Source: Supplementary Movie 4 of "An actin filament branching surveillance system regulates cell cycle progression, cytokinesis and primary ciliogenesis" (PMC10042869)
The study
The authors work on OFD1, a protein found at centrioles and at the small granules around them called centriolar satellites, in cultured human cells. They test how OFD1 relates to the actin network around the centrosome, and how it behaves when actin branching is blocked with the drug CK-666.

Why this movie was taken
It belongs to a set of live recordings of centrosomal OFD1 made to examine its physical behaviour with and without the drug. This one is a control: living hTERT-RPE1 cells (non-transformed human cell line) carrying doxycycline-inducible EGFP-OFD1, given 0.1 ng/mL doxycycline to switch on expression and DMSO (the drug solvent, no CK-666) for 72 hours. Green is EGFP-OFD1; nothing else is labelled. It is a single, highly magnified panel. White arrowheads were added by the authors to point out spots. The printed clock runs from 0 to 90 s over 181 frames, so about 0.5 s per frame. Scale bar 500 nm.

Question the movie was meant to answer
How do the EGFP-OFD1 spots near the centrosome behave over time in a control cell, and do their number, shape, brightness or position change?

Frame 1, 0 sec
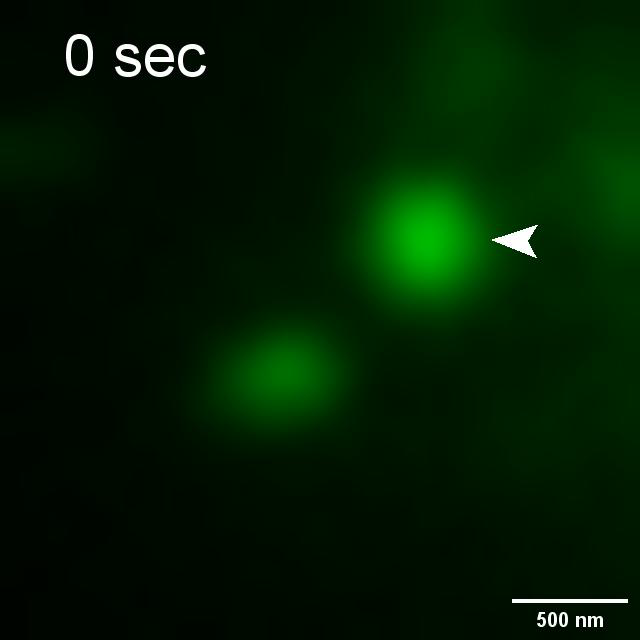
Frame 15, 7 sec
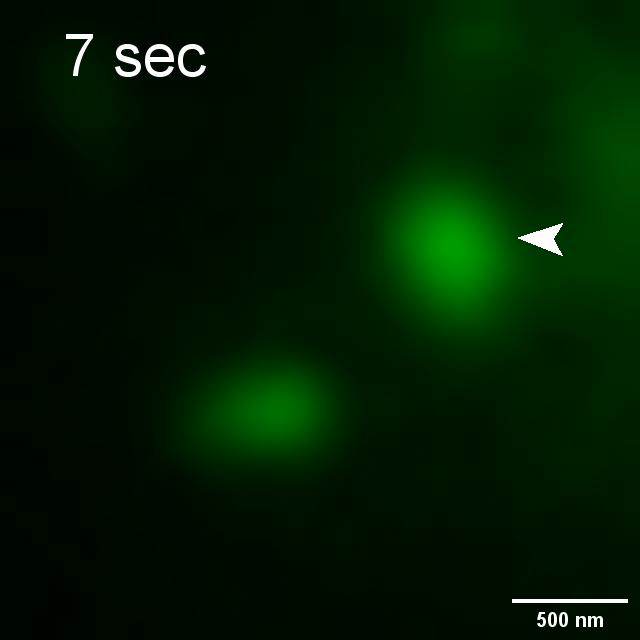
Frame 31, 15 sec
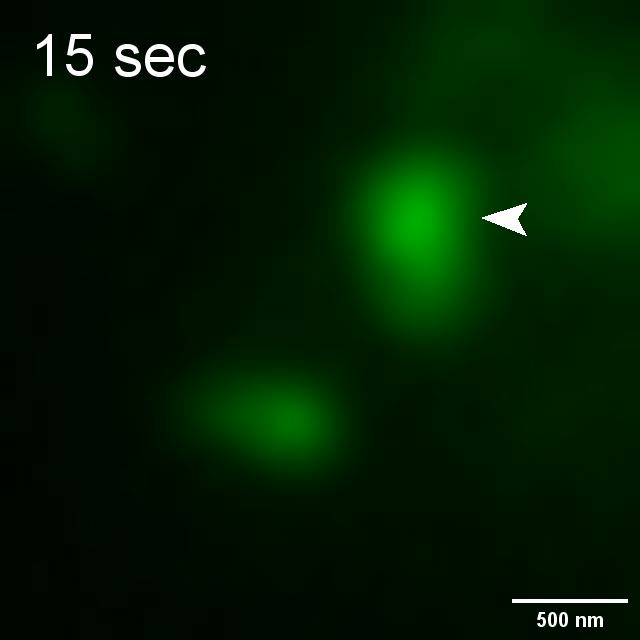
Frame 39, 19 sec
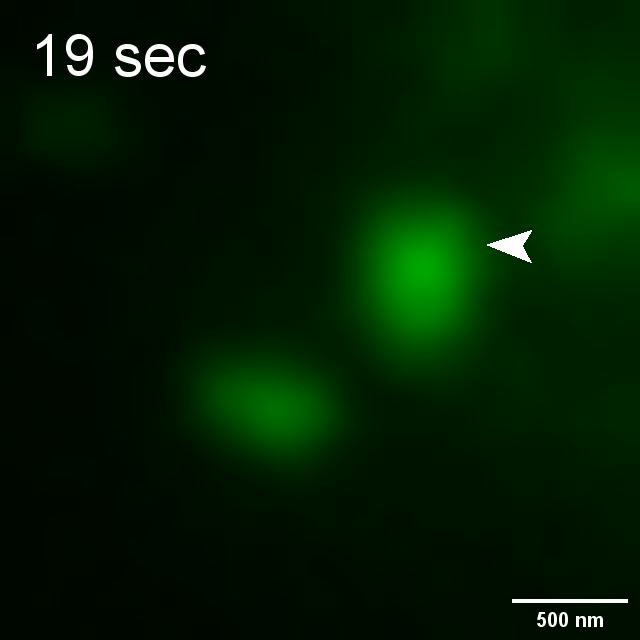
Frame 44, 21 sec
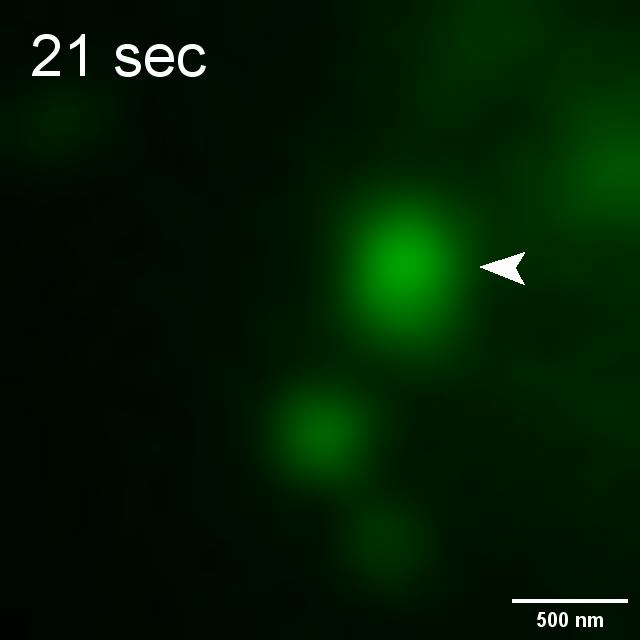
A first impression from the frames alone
The unit that separates at the end may have been present from the first seconds, so the 'division' may be an old pair becoming resolvable. Seen: within about 2 s the marked assembly is no longer round. By 7-18 s (frames 15-37) it is pear-shaped, with a bright head and a fainter lobe, well before the authors add a second arrowhead at 28 s. It then looks compact and brighter around 23-28 s, and lengthens again while its peak dims. Earlier notes found the summed signal of the final two bodies close to that of the starting spot. Inference: two preformed units that alternately stack along the optical axis (compact, bright) and lie in plane (long, dim) would give this sequence without OFD1 being divided. A rigid pair is not enough, because the centres go from a plateau of about 0.35 µm to about 0.6 µm, so any link must also stretch or break. A soft condensate that deforms repeatedly before fission remains possible.

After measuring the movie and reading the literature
The OFD1 spot was two-lobed before it "divided"
In one cell, the paper's single example of an OFD1 droplet dividing begins as a body too large to be one point and looks two-lobed by 15-21 s, before the authors mark two parts, so it may be an existing pair coming apart, although one soft body changing shape is not excluded.

First, what could not be tested: there is no depth information, no raw data, no PCM1 or centrin marker, and only one cell. The finding's own refutation test came out mixed.

The movie is the paper's example of a centrosomal OFD1 droplet undergoing fission. Was the second body made during the movie, or already there?

Seen. An isolated neighbouring spot gives the blur of a small object, sigma about 152 nm. The marked body is already 175-191 nm wide at the start, and a single spot of PSF width fits it far worse than it fits the isolated spot (6-12 v 1.6). From 15 to 21.5 s, before the second arrowhead at 28 s, two equal-width spots beat a smooth ellipse in 14 of 14 frames. Separation then shrinks from 308 to 229 nm, peak brightness recovers, and the body lengthens again to 362 nm and finally about 600 nm. The long axis turns smoothly throughout.

Against. In frames 5-30 and 45-64 one elongated body fits about as well as two spots, and better when width is fixed to the PSF. Early fitted separations are below the two-peak limit. Skew is small. The brightness ratio of the lobes changes, and total signal rises by about a fifth between frames 15-30 and 31-44. So "present from the first seconds" is not proved; "two-lobed by 15-21 s" is.

The best support is an event the authors did not mark. The lower spot is a clear head plus faint tail from frame 1 (1.6 v 2.8 for an ellipse), and the tail leaves at frames 43-44. That is 1 of 1 other separation in this movie. It shows that a pair can precede separation by 20 s here; it does not show that the marked body is the same.

My reading, at about 60%, is a preformed or early two-unit composite that loosens and parts. A soft condensate that deforms repeatedly remains at about 30%. Stacking in depth is untested, and a rigid dumbbell is excluded.

Of 2 other movies opened, neither tests this: Movie 3 saturates and Movie 5 shows a persistent cluster.

The paper calls the event fission and uses it for phase separation; Fig. 2b shows the elongated early body unremarked. The Peer Review File was read at matching text passages only; its Response Figs 4 and 9b were not viewed as images. The general caution is already in print (PMC6942051). What is left is one concrete instance of a known pitfall, not a new mechanism.

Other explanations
1. One soft condensate that elongates, rounds up, elongates and pinches off (about 30%). For: ellipse adequate in frames 1-30 and 45-64; roughly conserved signal and the peak-separation relation are expected equally; varying lobe ratio fits shifting material. Against: 14/14 frames favour two lobes at 15-21.5 s, followed by re-compaction with a continuous axis; minor axis does not thin (about 165 to 175-190 nm), weak because a neck would be below resolution; published FRAP recovers slowly to about 0.35-0.4 in 10 min, though it reports exchange of a whole cluster, not mixing inside a spot.
2. Two independent spots overlapping by chance in projection (about 7%). For: separate bodies are common and one passes at 65 s. Against: they remain within about 200-360 nm for over 60 s.
3. Focus, motion or arrowhead artefact (about 3%). Against: in frames 1-125 mainly one axis lengthens, the neighbour stays PSF-sized, arrowheads were masked. Focus does matter after frame 126.
4. The two units are centrioles rather than satellites: cannot tell, no marker; compatible with the best explanation.

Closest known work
PMC6942051 (opened at passages) is nearest: it warns that diffraction-limited features look round and hide structure, for roundness and fusion, and that fission/fusion alone is not proof of phase separation. Left as new: only the measurement that this one OFD1 "fission" example is two-lobed before it is annotated, with an unmarked pair separating in the same field.
PMC10042869 (opened at passages): source, calls the event fission.
PMC5219025 (opened at passages): satellites move around the centrosome and link to dynein; no such shape analysis in the passages read.
PMC8650133 (opened): no match for fusion, fission or phase separation.
PMC7946874 (abstract only): limited condensate fusion in Ciona, different system.
Searches 26-29 and 31-34 showed no re-examination of OFD1 fission; they cover only titles and abstracts of the open part of PMC.

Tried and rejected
First fit script gave no output; rerun on 5x block averages. Ellipse fits after frame 126 are unstable beside the neighbour, and two-spot fits at frames 131, 143, 181 failed; not used. Skew test did not prove a pear shape (0.01-0.11). PSF-width two-spot fit did not beat the ellipse in frames 5-30 or 45-64. Deconvolution shows head and tail lobes at frames 16-41 but can invent structure; illustrative only. Movie 3 flank fits (sigma 234/208 nm at frame 181) suggest a merged body wider than one spot, but clipping and a neighbour make them unreliable. Reference two-spot fits ran away at the crop edge in frames 91-158; discarded. Signal conservation of the unmarked pair was not established: 39-40 units before, about 23 for the head alone, tail left focus or frame.

